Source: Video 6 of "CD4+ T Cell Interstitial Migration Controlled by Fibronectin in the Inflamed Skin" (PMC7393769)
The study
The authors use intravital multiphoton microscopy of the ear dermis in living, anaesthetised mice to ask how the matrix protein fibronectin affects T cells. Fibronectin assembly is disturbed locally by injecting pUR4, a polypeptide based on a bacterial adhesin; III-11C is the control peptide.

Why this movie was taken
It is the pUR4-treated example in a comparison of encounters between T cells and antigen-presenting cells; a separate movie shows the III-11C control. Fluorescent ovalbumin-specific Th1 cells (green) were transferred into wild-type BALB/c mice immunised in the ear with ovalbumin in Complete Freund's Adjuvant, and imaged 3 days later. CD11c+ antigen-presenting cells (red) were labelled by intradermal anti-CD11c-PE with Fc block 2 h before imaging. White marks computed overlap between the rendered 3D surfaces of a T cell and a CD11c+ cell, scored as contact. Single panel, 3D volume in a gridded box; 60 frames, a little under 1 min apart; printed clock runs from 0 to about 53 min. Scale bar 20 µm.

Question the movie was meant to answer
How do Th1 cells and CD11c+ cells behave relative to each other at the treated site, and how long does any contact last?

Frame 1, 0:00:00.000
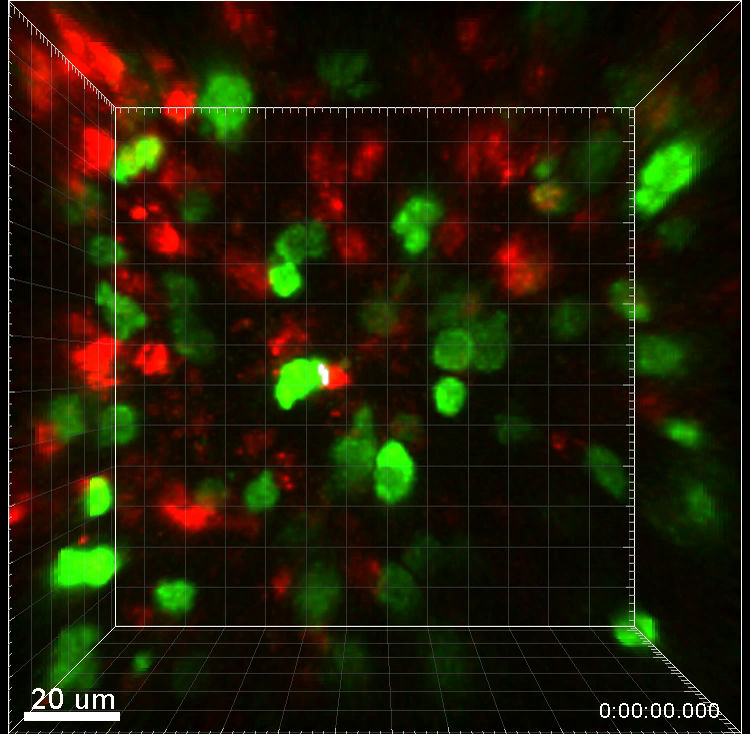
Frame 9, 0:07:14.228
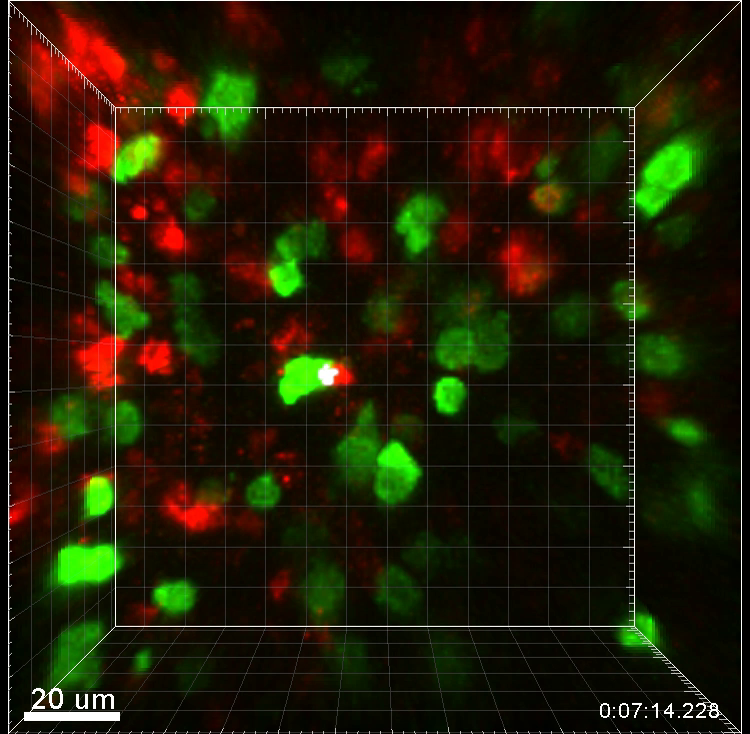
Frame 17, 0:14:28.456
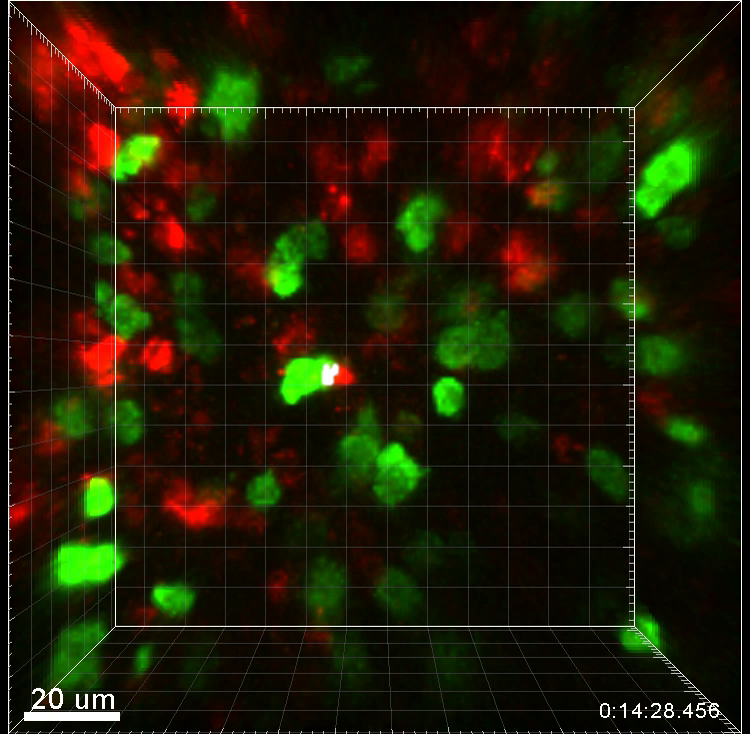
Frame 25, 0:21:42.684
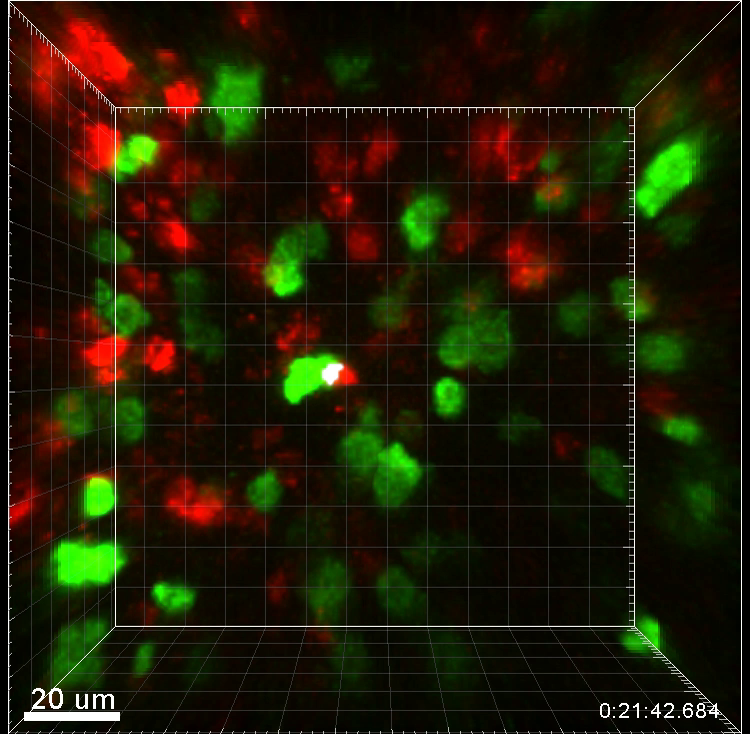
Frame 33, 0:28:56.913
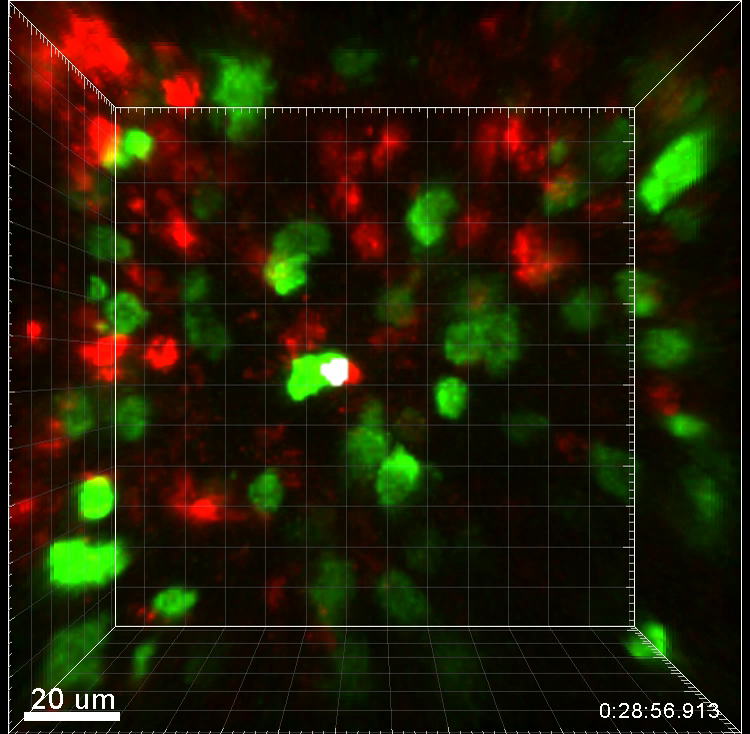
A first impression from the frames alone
One contact lasts the whole movie while its scored overlap grows along the T cell, not over the partner's far end. Frames: overlap is present in every frame and rises from about 5.5 to about 53 µm² in projection, with brief reversals. The late growth runs back along the T cell's upper side, while a cap of the partner at the far end stays uncovered. Inference: a T cell spreading over its partner should cover the partner, so this asymmetry fits better a CD11c+ process creeping along the T cell, CD11c-PE membrane passing onto the T cell (trogocytosis), or surface rendering that swells with signal. The first doubling precedes the drift and the T cell's enlargement, so not all growth is easily assigned to them. Neither start nor end was seen.

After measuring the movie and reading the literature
Contact patch growth is partly an imaging effect
One T cell stays against one partner cell for the whole 53 minutes, but the ninefold growth of its white contact patch probably owes much to the picture shifting and brightening and to unstable surface drawing, so it is not good evidence of cells spreading over or nibbling each other.

The decisive test, re-drawing both cells from raw optical sections at several thresholds, cannot be run here. Cause therefore stays inferred, and everything about growth concerns one pair in one movie.

The secure part is already published. One Th1 cell stays against a small CD11c+ cell, with white overlap in 60 of 60 frames. The authors call this a prolonged contact and plot durations in Fig. 6B. In the III-11C control, contacts form and end.

Projected overlap rises from 5.9 to 52.5 µm², in three phases.

Frames 1-29: overlap roughly doubles while the field dims. The front advances over the partner and its bare cap shrinks, while the rear edge moves little (rescaled). Brightening cannot explain this. Modest covering or slow tilt can. It is opposite to the proposed direction.

Frames 29-45: overlap follows field red, green and yellow area at rho 0.92-0.93. Three of the four most abrupt field changes carry overlap gains, together 20.9 µm² (p = 0.011, a test chosen after the fact). Yellow rises overall in three of four other T-APC neighbourhoods and falls in one. Field shift or brightening is the likely main cause here. Yet across all intervals, field change does not predict overlap change (rho 0.20, p = 0.13).

Frames 45-60: three of the five largest gains occur here at ordinary intervals, so a field jump does not explain them. They are the tongue along the T cell, which fills 54% of its region at frame 50, almost none at 51-53, all at 57, none at 59 and 34% at 60, while visible red there stays 94-113. That on-off pattern shows an unstable drawn boundary rather than a cell process or membrane patch that itself appears and disappears.

One result goes against a purely technical reading. Red at the tongue site rose from about 70 early to about 105 late, while the lower T cell showed no lasting rise. Some CD11c signal therefore came to lie on, above or below that part of the T cell. The second red object at the upper left, drift in depth, a process, or transferred membrane would all look like this in projection. Membrane uptake by CD4 T cells is known from co-culture, but nothing here singles it out.

I conclude: persistence is real and reported; frames 29-60 growth is probably mainly imaging and rendering (60-65%); the early doubling and the local red rise remain unexplained. In this movie, white supports contact or no contact, not interface size.

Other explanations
1. CD11c+ process moving along, above or below the T cell (about 20% as the main late cause). For: local red rise at the tongue site, a red object at the upper left and yellow there at frames 45-49. Against: the white vanishes within a frame while red stays. The flicker discredits the surface edge, not the red itself. Depth untested.

2. T cell covering its partner (about 10% for the late growth; about 50% for the early 8 µm²). For: front advance and cap shrinkage to frame 29 while the field dims. Against: late growth runs the other way. Slow tilt is not excluded.

3. Trogocytosis of CD11c-PE membrane (about 5-8%). For: the same local red rise. Against: no discrete fragment carried away, and a red neighbour in projection would look the same. No test here separates it from rival 1.

4. Z-drift or tilt bringing a stacked pair or the second red object into the surfaces. Part of the leading explanation; could also produce the local red. Not separable without sections.

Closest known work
Nearest: PMC7393769 (opened): same movie, same prolonged contact, duration plotted. What is left is only the time course of overlap size in this one pair.
PMC3852262 (opened): CD4 T cells, including from inflamed CNS, take up APC membrane in co-culture, by flow cytometry; same proposed process, no live contact.
PMC8151334 (opened): review; CD4 T cells acquire MHC II and other molecules from dendritic cells at contacts.
PMC3575485 (search opening only): CD8 T cells acquire MHC II from CD11c+ dendritic cells.
PMC5404712 (search opening only): dendritic-cell actin and extensive T-cell contacts.

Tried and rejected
- My first draft said the late growth was about 80% artefact and that tongue-site red only matched general brightening. A check showed a local rise, so this is lowered.
- The first draft counted two of four neighbourhoods rising; a check gives 3 of 4 rising overall, 2 of them with r of 0.9 or more.
- Frame-by-frame correlation with field measures was weak (r about 0 to 0.27; a check, rho 0.20).
- The permutation test was chosen after seeing the coincidences, so its p value is optimistic.
- A check failed on a script error; a check used a wrong bar length (corrected by).
- Phase-correlation shifts and several single-cell tracks were unreliable and are not used.
- Adaptive re-segmentation could not be run on a saturated projection.

